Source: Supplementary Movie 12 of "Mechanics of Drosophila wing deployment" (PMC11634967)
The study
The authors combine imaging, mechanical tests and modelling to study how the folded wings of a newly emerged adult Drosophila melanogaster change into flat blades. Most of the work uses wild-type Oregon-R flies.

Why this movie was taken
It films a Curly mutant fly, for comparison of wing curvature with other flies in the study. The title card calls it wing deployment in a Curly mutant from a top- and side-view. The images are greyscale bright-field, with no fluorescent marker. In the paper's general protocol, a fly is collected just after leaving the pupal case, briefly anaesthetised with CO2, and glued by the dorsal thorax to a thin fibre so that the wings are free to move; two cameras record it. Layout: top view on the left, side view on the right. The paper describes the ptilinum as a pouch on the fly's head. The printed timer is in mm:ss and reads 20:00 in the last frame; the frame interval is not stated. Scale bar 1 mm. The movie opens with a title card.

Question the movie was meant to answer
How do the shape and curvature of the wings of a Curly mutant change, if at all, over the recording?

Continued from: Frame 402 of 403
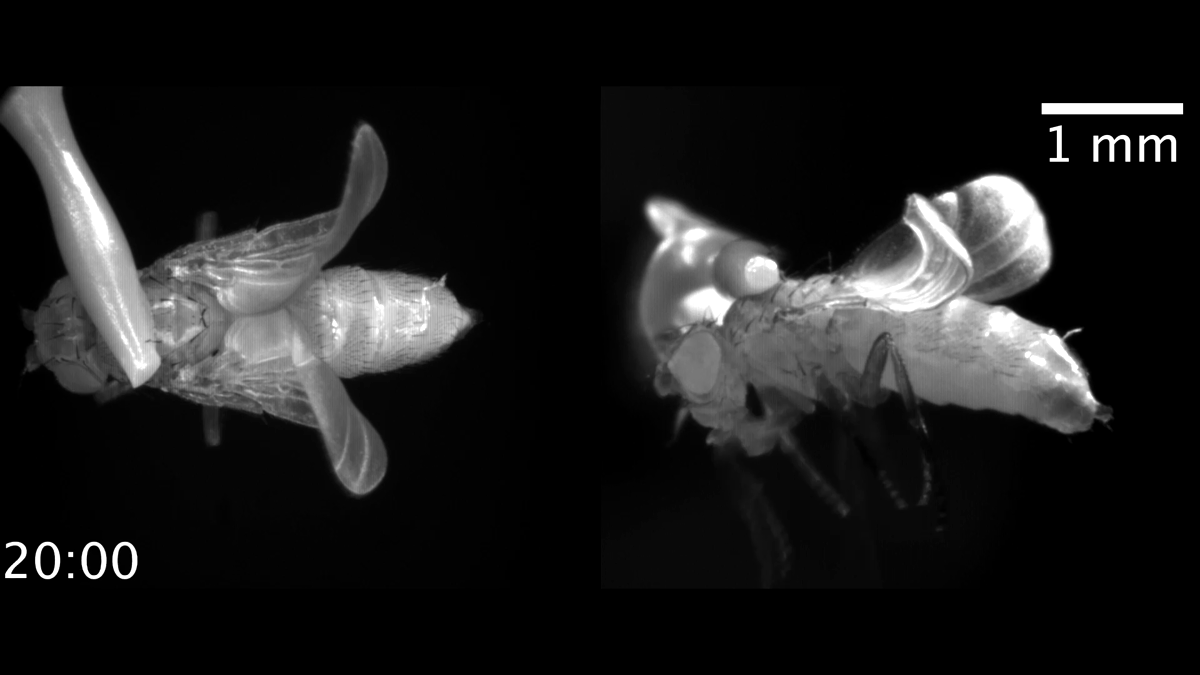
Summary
The newly emerged wing is a folded sac of two epithelial sheets with cuticle. In flies generally, air swallowing and abdominal squeezing raise haemolymph pressure, which opens the folds; the sheets later bond and stiffen into one blade. Here the Curly wings begin as nearly mirror-image packets at 00:00. They change little until 01:30 while the abdomen lengthens and the ptilinum swells, consistent with pressure building. The tips meet at the midline by 02:00, and by 03:00 both blades stand up, already arching toward the head while pleated. Most broadening follows by 03:30, with the ptilinum fully domed. The far blade's curl tightens until about 05:30, as the abdomen begins to shorten. The ptilinum starts to shrink by 07:30, drops visibly at 07:50, collapses from 09:30 and is nearly flat by 10:20, so pressure has probably fallen, yet the curl stays. The fly swings its wings between 03:50 and 04:30, repeatedly from 07:50 to 11:40, and at 15:00, probably with hinge muscles, but each blade returns bent. Both wings jump to a raised stance at 13:50 and return by 15:10, so that was posture. From then until 20:00 the curl is almost steady, even as legs, head and abdomen move. Fluid loss, bonding and hardening are not visible.

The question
The wings change from folded packets to opened but strongly upward-curled blades. The curl appears during unfolding, tightens in the far blade by about 05:30 and never flattens. The movie answers this clearly in qualitative terms: frame 102 shows the folded start, 147 the early arch, 172 and 215 spreading and tightening, and 325, 380 and 402 persistence. Frame 242 shows the bend sharply in profile. It answers only partly how much curvature changes: the near blade's apparent turn in profile falls from roughly 155° at 09:20 to 130° by 10:50 and then changes little, but hinge rotation could produce this. The study's wild-type movie gives a control: those wings arch down over the abdomen while unfolding and then flatten, so the upward arch is not a normal step. It is one fly of each kind, and later drying is not recorded.

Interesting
First, the bend precedes full spreading and is opposite to the wild-type arch. This suggests that the dorsal and ventral sheets already differ in area or stretchiness, with later drying perhaps only fixing the curve. I am moderately confident. Other work finds that Curly Duox acts on the last day of pupal life, and that expressing it in the dorsal wing compartment is enough to curl the wing (PMC4654585), whereas an older proposal put the cause in unequal contraction during drying. Labelling each sheet and measuring its strain, in Curly and wild-type flies, would test it.

Second, the curl is strongest in the outer blade, while the basal part is straighter and still lined at 20:00. The mismatch could vary along the wing, or basal veins and unopened folds could stiffen it. The pattern is fairly clear, its cause uncertain. Three-dimensional curvature maps and sectioned wings would help.

Third, the ptilinum and abdomen together act as a natural pressure gauge: both swell before the abrupt opening, and the curl outlasts the ptilinum's collapse. Pressure is therefore probably needed to open the wing but not to hold the curl. Confidence is moderate, because pressure is not measured and abdominal tilt changes apparent length. Recording pressure during Curly deployment, or releasing it early, would test this; when deployment is interrupted in the study's wild-type fly, the wings shrink back and crumple.

